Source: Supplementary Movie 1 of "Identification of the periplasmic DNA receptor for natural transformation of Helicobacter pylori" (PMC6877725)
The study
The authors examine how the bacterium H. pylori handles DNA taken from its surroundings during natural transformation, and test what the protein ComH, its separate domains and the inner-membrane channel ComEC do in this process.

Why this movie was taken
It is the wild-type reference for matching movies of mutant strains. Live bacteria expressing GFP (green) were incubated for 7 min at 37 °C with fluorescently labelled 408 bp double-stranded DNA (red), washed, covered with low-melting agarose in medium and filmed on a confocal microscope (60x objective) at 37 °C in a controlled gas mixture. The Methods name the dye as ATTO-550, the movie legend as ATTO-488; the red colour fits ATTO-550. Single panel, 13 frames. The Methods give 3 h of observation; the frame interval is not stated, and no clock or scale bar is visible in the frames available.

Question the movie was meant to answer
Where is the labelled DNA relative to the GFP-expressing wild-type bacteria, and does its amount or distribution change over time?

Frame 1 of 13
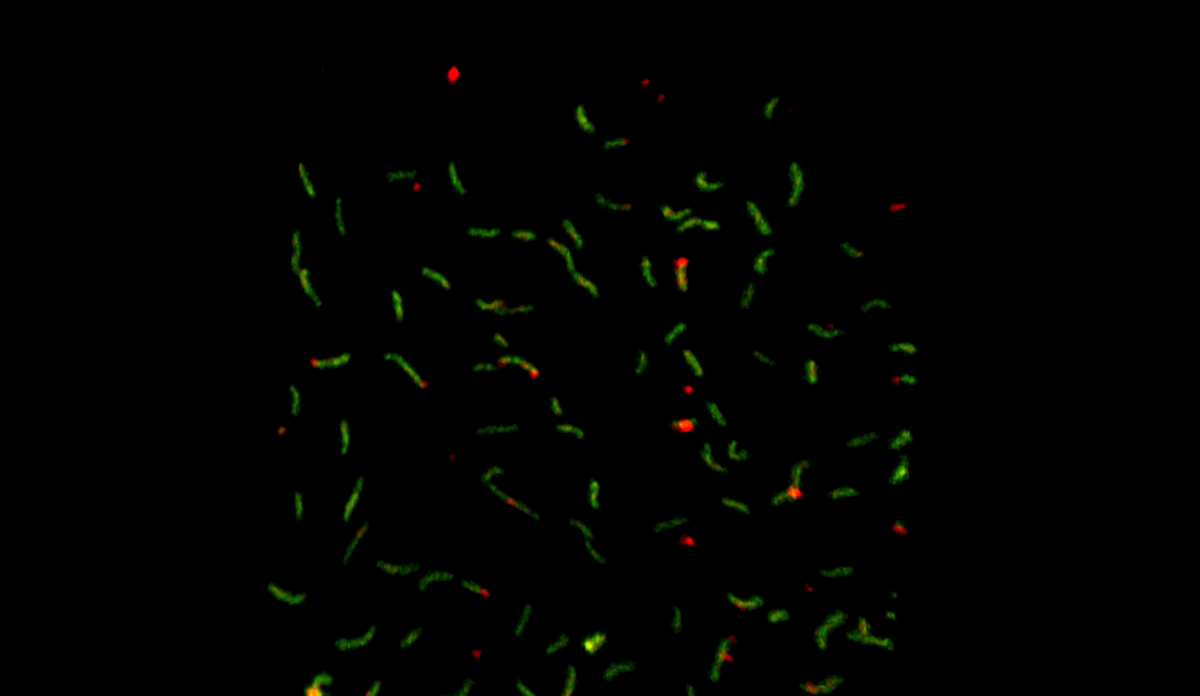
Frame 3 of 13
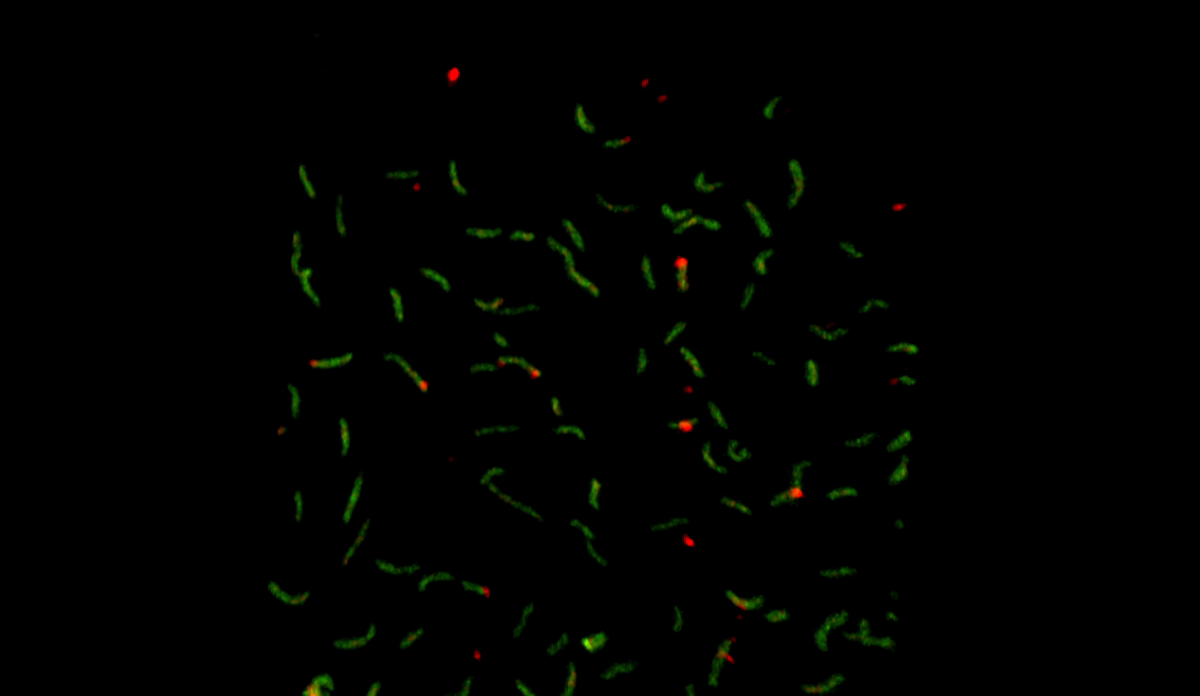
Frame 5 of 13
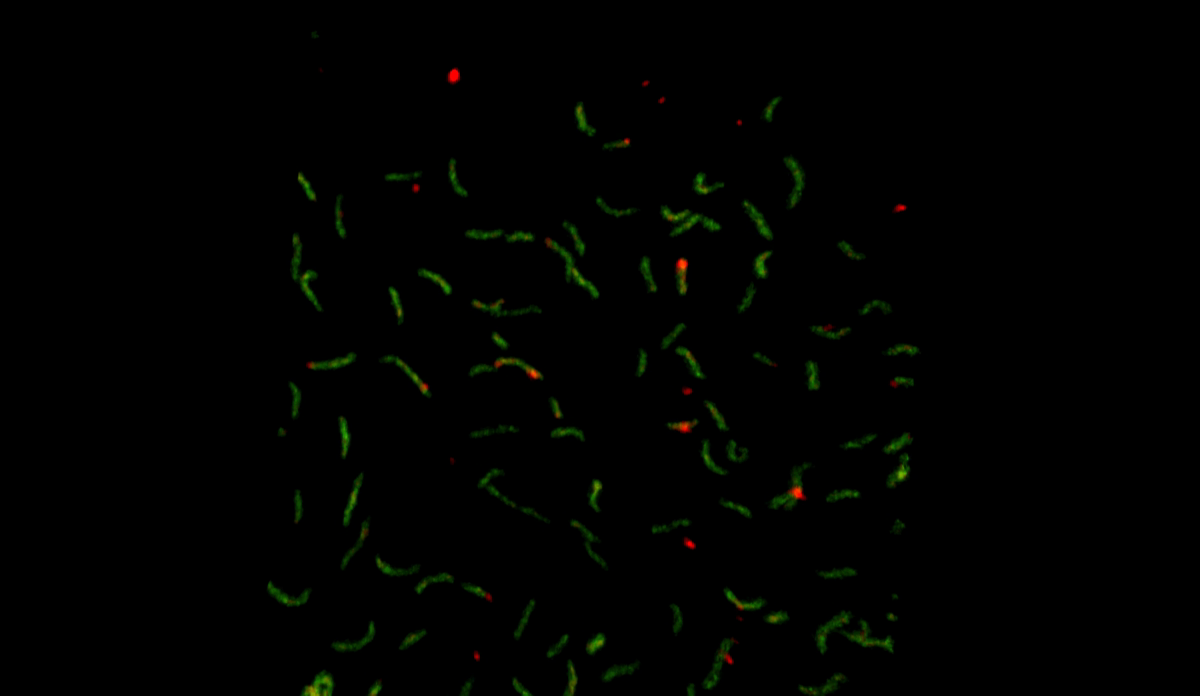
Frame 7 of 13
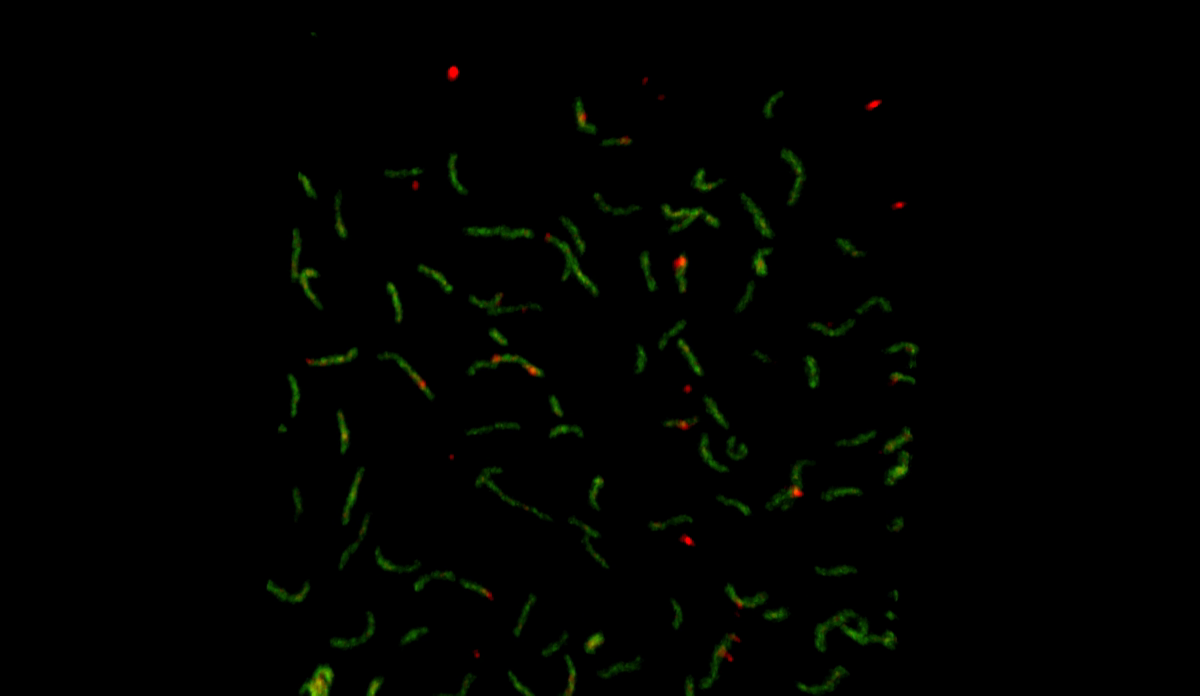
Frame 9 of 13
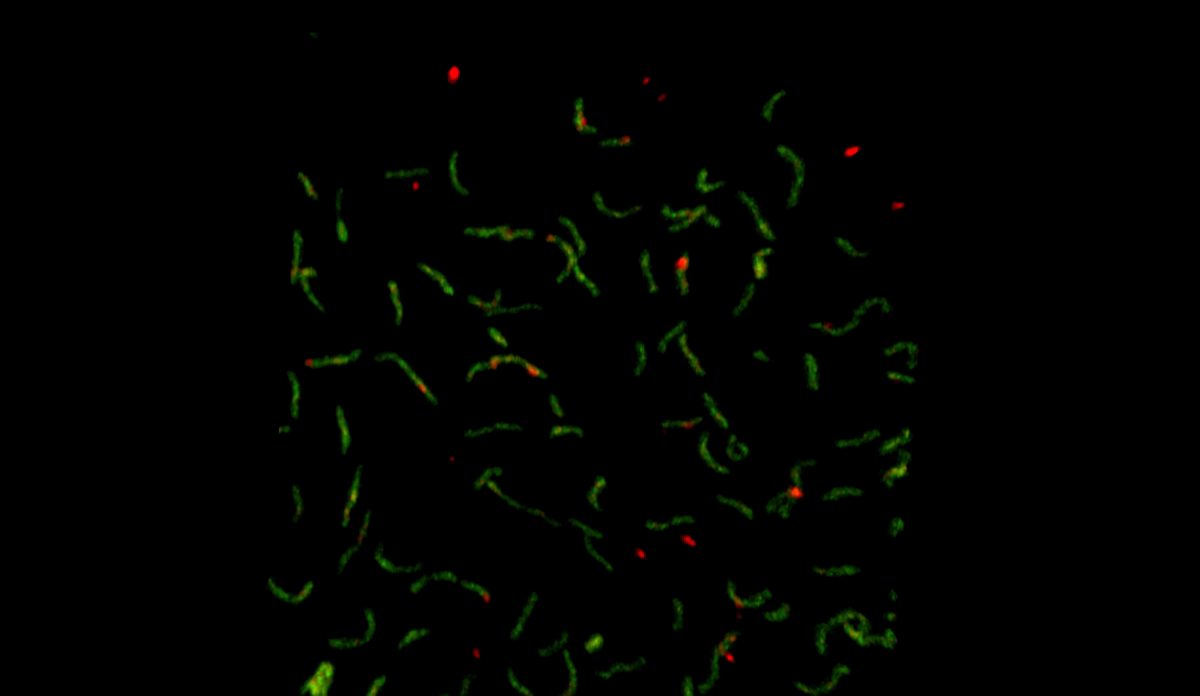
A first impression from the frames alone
Growing cells leave large DNA deposits behind but carry some polar foci outward. In four deposit-bearing sites, GFP comes to extend beyond a focus that was at or near a cell end in frame 1; around the junction deposit, arms are visible on more sides by frames 8-13. In at least two other rods the focus stays at the tip as the rod lengthens. Known sidewall growth predicts that material fixed to an inert pole rides outward. Being passed therefore suggests substrate-stuck DNA with the cell sliding past, a deposit outside the polar cap, or uneven tip extension. This is inference, but it could sort surface-stuck deposits from envelope-held ones without resolving the envelope. The two classes would then not be equally good evidence of uptake.

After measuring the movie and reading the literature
Growing bacteria outgrow some DNA spots at their tips
In three time-lapse films of growing Helicobacter, 7 of 12 scorable spots of labelled DNA that began at a cell tip were outgrown by that tip and 5 stayed on it, and spot brightness did not predict which; why is untested.

What cannot be tested comes first. None of the three films has DNase-treated cells, a wall label, or a strain unable to take up DNA. The cause of the behaviour below is therefore inference.

What is seen: I tracked 15 hand-picked DNA foci at or near cell tips. Of 12 that could be scored, 7 were outgrown by the tip and 5 stayed on it. In the wild-type film the long rod gains 34 px of green beyond its focus, the arched rod 16 px and the short bright rod 14.5 px, while those foci move 5.6, 0.5 and 2.1 px. The advance is steady and visible in green alone, without field drift. The junction deposit and left arch focus are confounded by neighbours. One rod clearly carries its focus outward; the horizontal rod mainly holds its pole still and grows at the other end. Both outcomes recur in the comEC and ComH-CTD films. Brightness overlaps between classes, so 'large deposits stay, polar foci ride' is not supported.

What it means: if a spot were tied to a uniformly stretching wall, even starting 6 px from the tip it would end 11 px away in the long rod, not 35. Of 5 passed foci where this could be computed, 2 exceed the prediction clearly, 2 by only 3-4 px, and the comEC one fits ordinary stretching. Two dividing daughters show foci 5-6 px short of the wall-bound position, one of them that same comEC cell, so its two tests disagree. Most foci, passed or not, barely move in the lab frame (8 of 12), which favours partial holding by glass, agarose or a clump. But stillness does not separate the classes, several still foci jitter more than cell-free clumps, and two passed foci shift 11-13 px. Foci also depend on uptake genes. DNA loosely held in the envelope, or uneven growth despite published sidewall-dispersed synthesis, remain open.

Passing a deposit can raise the share of red lying over GFP (0.41 to 0.96 in the long rod), but a deposit never passed also rises, and the ComH-CTD curve is flat, so the paper's strain comparison is not explained by it.

The source material read does not describe this; the authors concede microscopy cannot place the DNA. The nearest opened work is polar retention of E. coli surface spots. What remains new is a small description with undecided cause. Being passed does not, on this evidence, sort surface-stuck from taken-up DNA.

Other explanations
1. Taken-up DNA not rigidly tied to the wall lags as it grows. 0.2. For: focus formation needs uptake; seen in comEC and ComH-CTD cells; some foci shift. Against: 5 of 7 passed foci keep one lab position.
2. Deposit just off the polar cap plus ordinary sidewall stretch. 0.15. For: explains Movie 2 a to frame 9 (11.5 v 9.6-10.0 px) and nearly C and Movie 3 b; blur about 5 px. Against: A and Movie 3 e. Note that the Movie 2 septum test (frames 9-13) gives a 5 px lag, so the two tests on that cell do not agree.
3. Uneven growth near one end, focus on old wall. 0.15. For: in A most lengthening is on the focus side; septum-focus distances change little. Against: published synthesis is excluded from poles and dispersed along the sidewall (PMC7012605). Not tested here: GFP gives no wall marker.
4. Second cell, tilt or focus change. 0.05. Explains the left arch focus, the junction, late F and Movie 3 c; not isolated rods with steady advance.

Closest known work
Nearest opened: PMC3459847, E. coli outer-membrane spots diverge during sidewall growth and are retained at poles. Same: surface markers read against growth; polar retention resembles the carried foci. Differs: passages read show no marker that a tip grows past, and not DNA. Left as new: only the description of H. pylori tips outgrowing labelled DNA, 7 of 12.
PMC7012605 (opened): H. pylori wall synthesis dispersed on sidewall, excluded from poles; no DNA.
PMC5269756 (opened) and PMC13395361 (opened): H. pylori DNA foci counted; no growth tracking in passages read.
PMC3879209 (opened): V. cholerae ComEA clusters form then disperse in the periplasm.
PMC10046745 (opened): search words gave no match, so not assessed.
PMC8262900 and PMC12146716: listing only; DNA held at cell surface near poles, and DNA adsorbed to chitin.

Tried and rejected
Drift: excluded. Brightness as sorter: ranges overlap. Lab stillness as sorter: fails, 3 of 5 staying foci are also still. Ordinary stretch: not excluded for Movie 2 a, marginal for C and Movie 3 b. Movie 3 a whole-cell length (53 to 51 px) is invalid because it divides; E and Movie 3 b, c lengths touch the window edge. GFP texture as wall marker: too noisy; only 2 septa usable, with early septum minima unstable. Length thresholds 30-50% agree within about 3 px. Passing as a source of apparent internalisation: red share overlapping GFP rises in A 0.41 to 0.96 and Movie 3 a 0.40 to 0.94, and in E does not; overlapping area falls or is flat at other sites, and even the never-passed brightest deposit rises 0.16 to 0.42, so growth past a deposit is not the only cause. ComH-CTD cells pass foci yet their curve is flat: it does not explain the strain difference.

